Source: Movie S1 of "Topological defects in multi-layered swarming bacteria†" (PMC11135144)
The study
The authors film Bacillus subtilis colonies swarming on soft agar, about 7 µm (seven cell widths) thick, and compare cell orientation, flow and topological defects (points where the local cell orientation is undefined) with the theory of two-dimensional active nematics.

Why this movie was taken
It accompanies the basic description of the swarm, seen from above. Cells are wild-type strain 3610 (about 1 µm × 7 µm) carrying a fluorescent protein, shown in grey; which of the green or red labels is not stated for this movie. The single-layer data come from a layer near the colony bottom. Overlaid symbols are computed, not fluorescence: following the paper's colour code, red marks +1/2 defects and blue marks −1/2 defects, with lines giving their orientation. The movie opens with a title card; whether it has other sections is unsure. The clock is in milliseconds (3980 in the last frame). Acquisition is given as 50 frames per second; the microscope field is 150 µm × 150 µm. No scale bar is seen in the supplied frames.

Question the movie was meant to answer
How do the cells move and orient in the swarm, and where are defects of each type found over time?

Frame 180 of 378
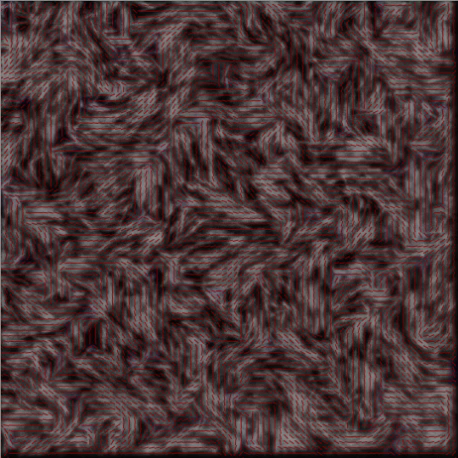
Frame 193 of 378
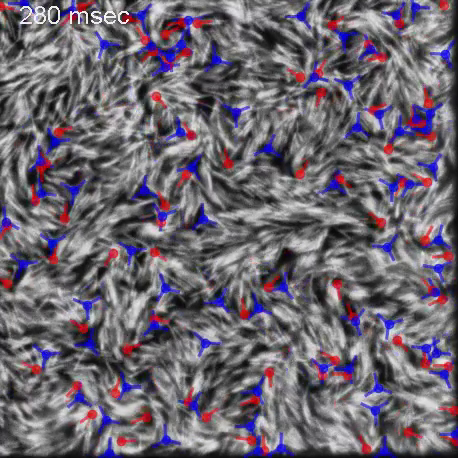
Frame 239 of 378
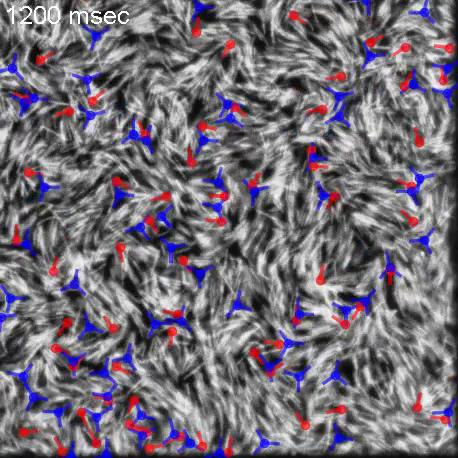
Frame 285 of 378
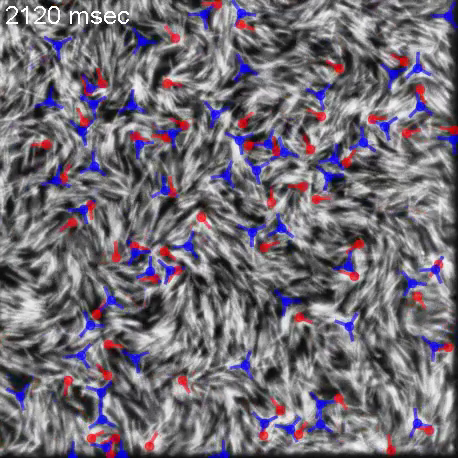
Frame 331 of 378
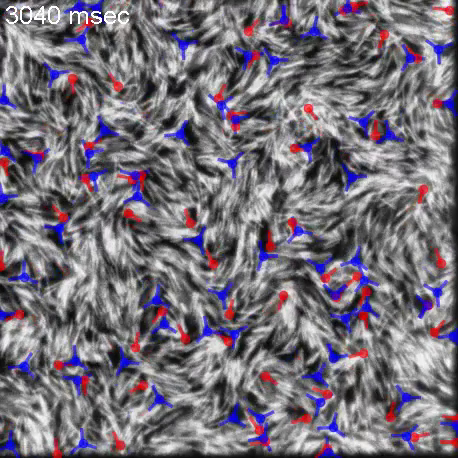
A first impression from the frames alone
Two +1/2 defects separate much faster than the cells flow, and may speed up. The notes measure the pair going from about 16 µm apart at 1580 ms to about 40 µm at 1820 ms. That is about 100 µm/s relative, or about 50 µm/s each if shared equally. At 1700 ms I estimate about 23 µm apart, so most of the separation comes in the second half. The mean cell flow is about 15 µm/s, and flow around +1/2 defects averages about 10 µm/s. A defect outrunning its cells cannot simply be carried by them. Inference: the alignment change spreads as a turning front through cells that move less, or new +1/2 defects are nucleated ahead of the old ones, or cells from other layers replace the rods at the tip.

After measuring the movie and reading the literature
Swarm alignment defects outrun the cells around them
In a swarming bacterial colony the comet-shaped faults in cell alignment move on average about one and a half times as fast as the cells at their tips, and the very fast pair singled out here combined such motion with at least one sudden hand-over to a newly formed fault ahead.

What could not be tested comes first: rods cannot be followed through the event because drawn symbols cover the cores, there is no depth channel, and there is only one movie.

In this swarm, rods share local directions, and a +1/2 defect is the tip of a comet where that direction folds. The reader saw two such tips fly apart faster than cells swim. That is in the pixels: 16.0 µm apart at frame 258, 39.3 µm at frame 270. Each tip covers 65-73 µm/s while cells move about 20 µm/s. Nearby flow accounts for about a sixth of the left tip's path and 40-55% of the right's.

The speeding up is not smooth. The tips nearly pause, hop between frames 262 and 268, and pause again. The largest hop is a hand-over: in frame 263 a newborn pair sits just ahead of the old left tip; one frame later the old tip and the new -1/2 are gone. My own orientation map shows that pair one frame earlier, 10 µm ahead. With coarser smoothing it is a single jump, so a strip of rods realigned. I cannot claim that this is general: of 261 large steps, 83 have a -1/2 in between, against 46 by rotated control. The right tip's hop showed no pair.

Is outrunning exceptional? The raw section is the same recording upside-down, giving clean cell flow beneath the authors' defects. Along their heading, defects beat their cells in 44 of 63 tracks, on average 1.52-fold [1.23-1.81]; without hops, 31 of 44, 1.44-fold [1.21-1.71]. Defects that I detected independently at three filter widths give 1.56-1.78. Nowhere along the axis within 20 px do cells keep up on average. Against this, about 30% of tracks do not outrun their cells, and correcting flow for a 15% loss leaves only 26 of 44 hop-free tracks. The featured pair is in the top few per cent of displacements.

The paper gives 10 µm/s as the defect's own speed, taken from core flow. I recover that flow, 10.4 µm/s, but tips advance at 17-21 µm/s. The authors' Figs 4A and S2D imply fast motion too, uncompared with flow.

A defect is a pattern, so moving through material is expected in principle; pair creation along walls is textbook, while simple theory has the defect riding its own flow. Hence a new case of a known kind. What turns the rods is untested. The printed 10 µm bars contradict the 150 µm field; displacements favour 150 µm, and the ratio is unaffected.

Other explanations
Wrong length scale (<5%): the 10 µm bars in frames 70-94 and Figs 1B, 2D, 6, 7A imply a field near 68 µm, contradicting the stated 150 µm. My +1/2 mean squared displacement at 0.5 s is 218-286 µm² at 0.3275 µm/px versus 45-59 at the bar's scale; Fig. 4A reads about 330. Core flow comes out 10.4 µm/s, as published. Against: my mean swarm speed is 20-21 µm/s rather than 16. The ratio does not depend on scale.
Pure identity swap with an unrelated older neighbour (10%): no older +1/2 lay where the left head landed; it came from a newborn pair. Cannot explain the hop-free tracks.
Detection jitter (10% for the average, certain contributor to single steps): one-frame steps are 3-4 px and -1/2 defects step almost as much; coarser filters, with less jitter, keep or raise the ratio.
Optical flow too low (15%): a 14% correction leaves 41 of 63 and, without hops, only 26 of 44 tracks faster, so the hop-free track count is then weak although its mean ratio stays above 1. Blur from cells at other depths lowering the flow is not excluded.
Survivor bias (part contributor): only tracks of at least 10 frames (7-frame window, 4 samples) are counted; one-step data from all oriented heads still give 1.56 [1.41-1.73] with hops removed.
Rods exchanged between layers: untested (15% contributor).
Duplicate or dropped frames: differences steady near the event; rejected.

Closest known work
Nearest opened: PMC11135144 (source), same defects; gives core flow and displacement separately. Left as new: their ratio, and one resolved hand-over.
PMC8791053 (opened, passages): theory, +1/2 'rides along with the flow it itself generates', elastic stress neglected; here the defect exceeds core flow about 1.5-fold.
PMC6104062 (opened, passages): review; distortion walls are preferential sites for ± pair creation and +1/2 runs along them restoring order. Same kind as the hand-over and aligned band; no defect-to-cell speed ratio for a swarm in the passages read.
PMC9929493 (opened, passages): says neglected elastic stress, flow alignment and defect interactions may change defect dynamics.
PMC11754464 (opened, passages): Myxococcus cell flow about defects in the comoving frame; no ratio in the passages.
PMC12423650: abstract only. Papers on the role of flow in defect motion and on swarming Serratia (source ref. 31) were searched for and not found in the open collection, so an earlier report of such a ratio is not excluded.

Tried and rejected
Flow inside filled-in overlay: failed against raw pixels (r 0.40-0.53). First flow script returned nothing, rerun smaller. Projecting displacement on its own direction: jitter-biased, replaced by head orientation. 'A -1/2 within 12 px' as hand-over test (70% vs 40%): long segments pass more symbols, so replaced by the rotated control, which gave only 83 vs 46 of 261. Scale-bar calibration rejected on displacement. Smooth acceleration rejected: discrete hops between pauses. Earlier ratio of 1.7 from pooled overlapping samples narrowed to about 1.5 from per-track means.

